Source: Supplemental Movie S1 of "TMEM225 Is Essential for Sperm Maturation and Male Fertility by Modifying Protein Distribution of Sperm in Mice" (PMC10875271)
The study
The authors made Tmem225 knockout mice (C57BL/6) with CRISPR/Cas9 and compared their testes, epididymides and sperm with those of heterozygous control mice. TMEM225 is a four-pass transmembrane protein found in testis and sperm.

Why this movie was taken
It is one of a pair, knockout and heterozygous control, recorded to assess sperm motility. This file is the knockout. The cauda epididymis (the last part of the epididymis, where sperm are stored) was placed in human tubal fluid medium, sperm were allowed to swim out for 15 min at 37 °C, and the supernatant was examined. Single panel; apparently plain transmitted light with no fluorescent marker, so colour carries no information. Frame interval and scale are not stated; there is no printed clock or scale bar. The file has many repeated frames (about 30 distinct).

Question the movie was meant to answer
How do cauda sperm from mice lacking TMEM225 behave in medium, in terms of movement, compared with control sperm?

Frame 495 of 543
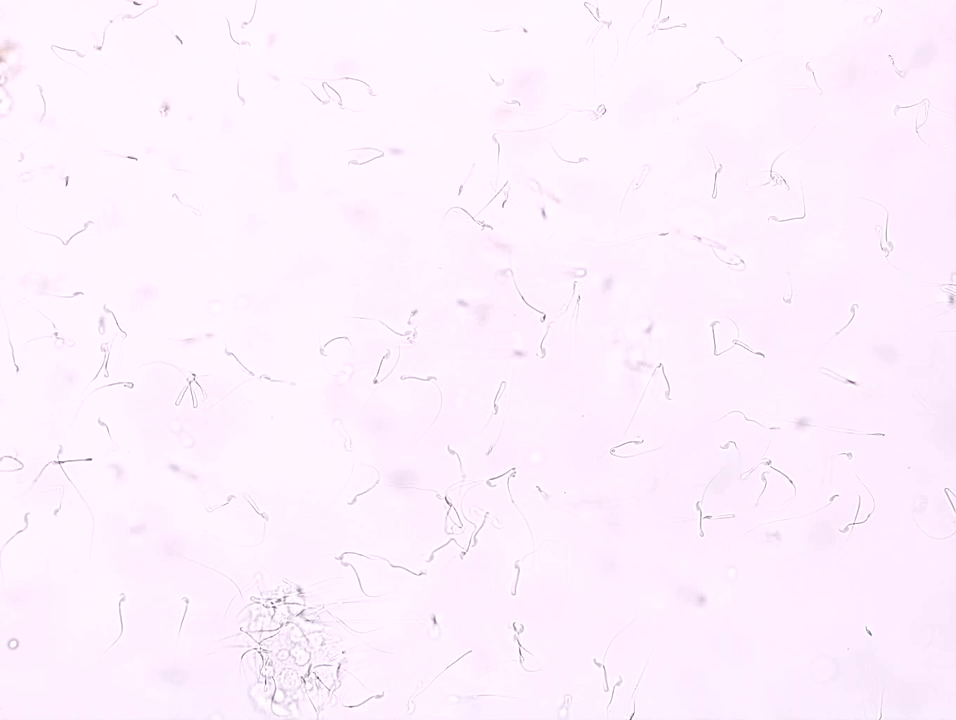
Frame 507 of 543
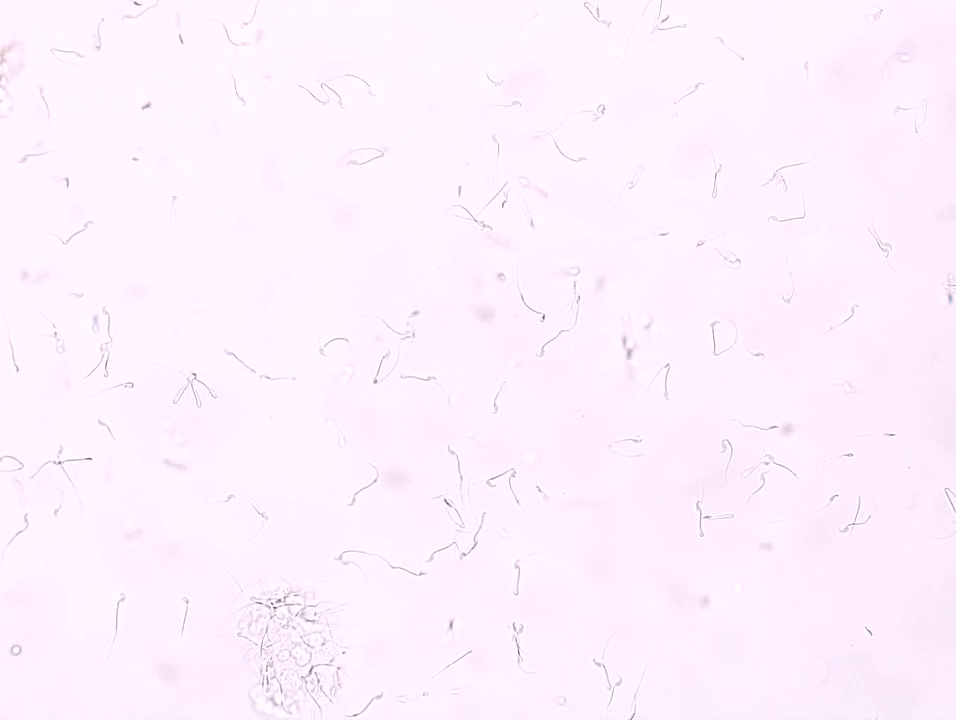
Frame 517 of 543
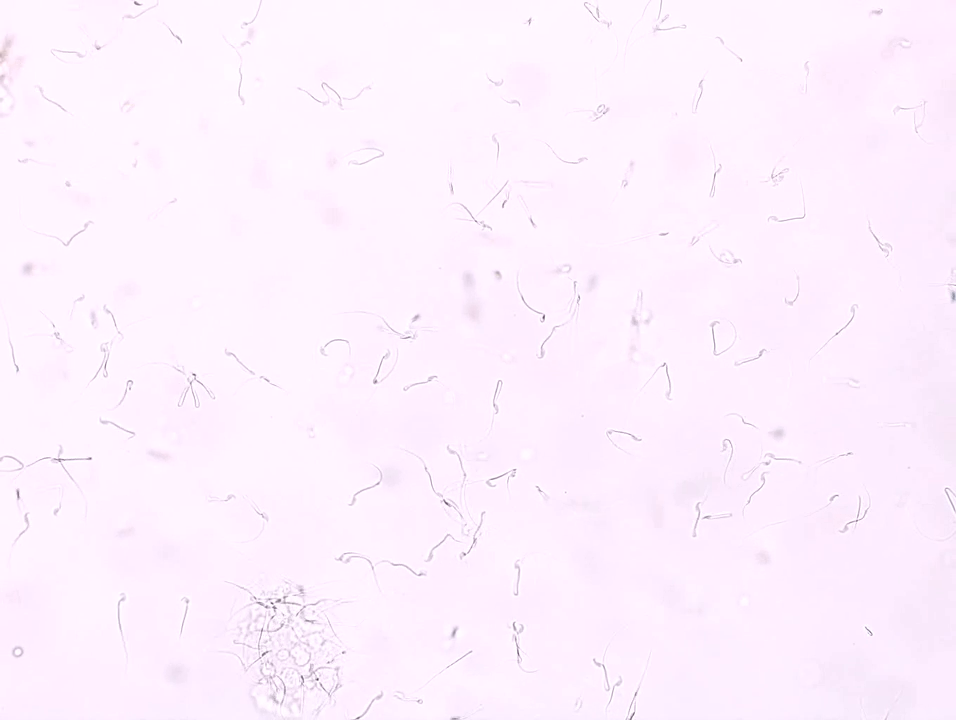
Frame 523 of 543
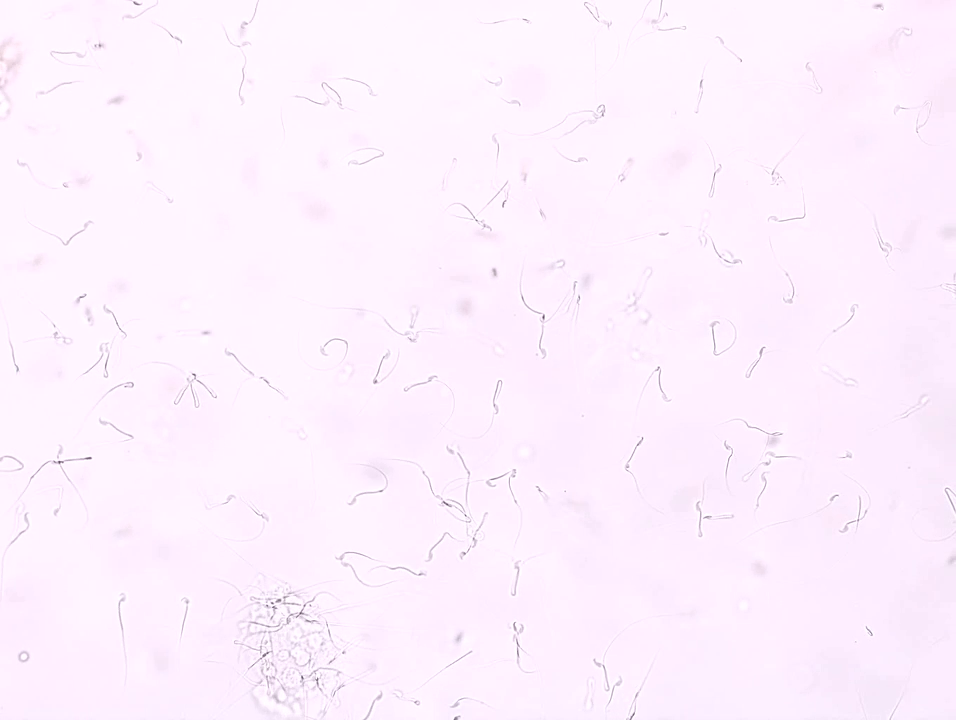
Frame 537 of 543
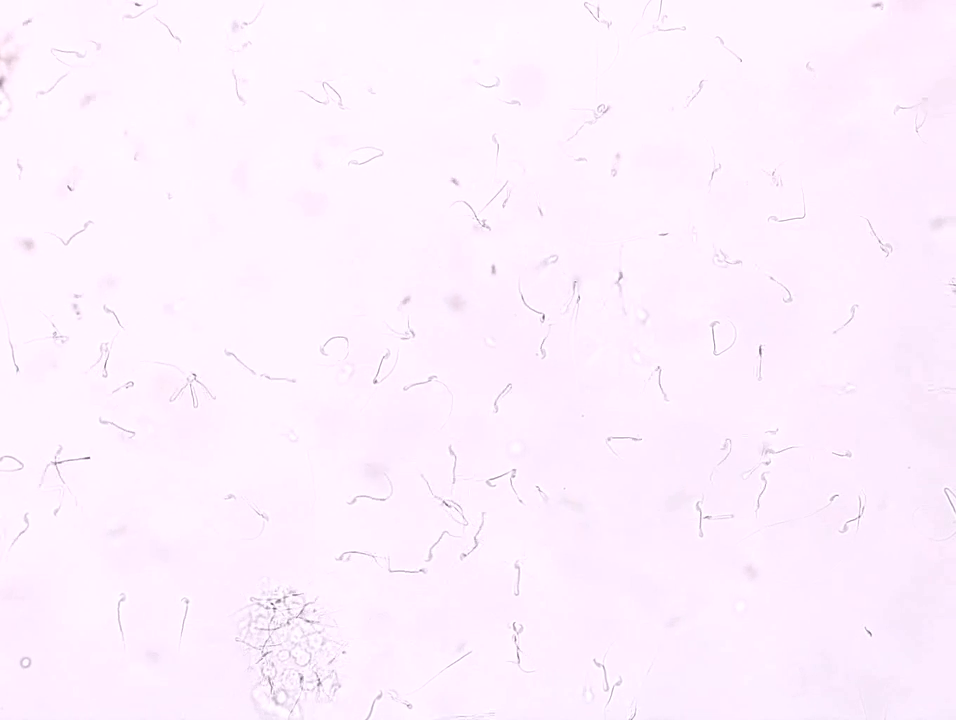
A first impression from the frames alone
A kinked tail acts as a reversible hinge, with a round body in the crook. Seen: the angle between midpiece and principal piece opens widely from 517 to 523 and is acute again by 537. The bend itself never disappears, and a round body sits at or near the crook. Known: swelling or weak junction structures can angulate sperm at the midpiece-principal piece junction. Inference: the junction is compliant, so flagellar force flexes it instead of passing down the tail. That differs from a membrane-locked fold. Rolling of a rigid V could mimic part of the change.

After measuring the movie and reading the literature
Kinked mutant sperm tail opens and partly recloses
In one sperm from a mouse lacking TMEM225, the angle across a sharp tail fold holding a small round body opened by about 60 degrees and partly closed again, but the movie cannot show whether the joint itself gives way or the tail just beyond it is beating.

The test that would establish a hinge did not succeed: a crook of constant true angle can still explain the most closed and most open poses if the first stretch of tail tilts out of plane by about 43 degrees or more at 8 px (33 if the midpiece is slightly longer than its longest view). What survives is narrower: one sperm, held at its head tip, changes shape around a persistent kink.

Mouse sperm lacking TMEM225 leave the epididymis with tails folded where the midpiece meets the principal piece. In the cell at about (625,450) the angle across that fold, read at 14 px, is mostly near 58 degrees at frames 494-508, 66 at 517, 123 at 523, 124 at 528 and 78 at 537. At 8 px it is about a right angle at 537, and the earlier value is not regained. A round body, probably a cytoplasmic droplet, stays in the crook and moves with it. Four kinked neighbours, picked as static, vary by standard deviations of 1.5 to 6.8 degrees, so the change is not measurement noise. The file has 290 distinct images, so it is not a frame artefact either.

Rolling of a wholly rigid V is rejected. The cell does roll, but at 473-488. Over the long tail, worst-case depth gives at most 74 degrees at 502 and at least 82 at 523, with end points read by eye. That leaves two readings. Either the joint gives, or a short stable kink is followed by an actively bending principal piece. About 45 of 65 degrees is already present at 8 px, which favours the first; the tail still curls round the droplet when most open, and the local test fails to exclude the second. I put the second at 60% and the joint at 30%.

The measured score is one of five kinked knockout cells, from a chosen sample. A second cell's tail also sweeps beyond a lasting crook, seen by eye only. The heterozygous movie gave no clean match, so no link to TMEM225 is tested; nor is the annulus, the dense fibres or the force.

The source paper counts V and hairpin tails in stained sperm, shows a droplet enclosing two tail profiles, and uses the movies for motility. It plots no live angle. The nearest known case is the Odf4 mutant: hairpin, droplet, active principal piece, still midpiece. Only the single-cell time course is left as new.

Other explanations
(1) Fixed short kink plus principal-piece beating: 60%, leading. For: tail still curls round the droplet at the most open frames; constant local angle not excluded; a second knockout cell near (430,565) without an obvious droplet keeps a sharp crook while the tail beyond sweeps (by eye). Against: about 45 of the roughly 65 deg change is already present at 8 px. (2) Rolling or tilting of a wholly rigid V: about 7%. For: this cell does roll at 473-488. Against: head appearance is steady from 494 to 543, and the depth-bounded angle sets do not overlap. (3) Passive drag on the tail as the midpiece swings: possible contributor; against it, tail direction is not constant either, 23 deg at 508, 67 at 517, 57 at 523, 87 at 543. (4) Repeated frames or compression: about 1%; the change runs through many distinct images while neighbours stay static. (5) Membrane-held fold: a wholly rigid lock of the entire tail is contradicted; an elastic one, or one rigid only at the crook, is not.

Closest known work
Nearest: PMC9941515 (opened, passages), Odf4-null sperm: hairpin with large droplet, motile principal piece, videos; demembranation and reactivation mostly straightens them. Same: kink, droplet, active tail beyond it, which is the leading reading here. Differs: gene; midpiece beat zero there, while here the midpiece swings about the pinned head. What is left as new: a crook-angle time course in one Tmem225-null sperm; I could not watch the Odf4 videos, which may show the same. PMC5095606 (opened, passages): Slc22a14-null; higher osmolality shifts hairpins to V, detergent partly restores; population change, not one beating cell. PMC7827751 (opened, passages): Cabs1-null tails bent at the junction, rising along the epididymis. PMC10453820 (opened, passages): Ttc6-null sharp bend at the junction. PMC11648301 (opened, passages): review linking annulus mutants' hairpins to fragility and mechanical constraint. PMC12218091 (opened, passages): midpiece stiffness by high-speed imaging in Ccdc112 mutants.

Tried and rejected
A wholly rigid V was tested with a depth-bounded angle calculation and rejected. A locally rigid crook was tested and could not be rejected; this lowered the hinge from about 45% to 30%. Frame-repeat artefact rejected. The Het position (315,245) was set aside as stuck sperm. The second knockout cell (430,565) was examined at higher zoom but only by eye. An earlier suggestion that tail direction stays nearly constant was narrowed: it holds only for frames 519-532. No frequency is given because the frame interval is unknown. One search for TMEM225 hairpins gave only the source paper on this gene.

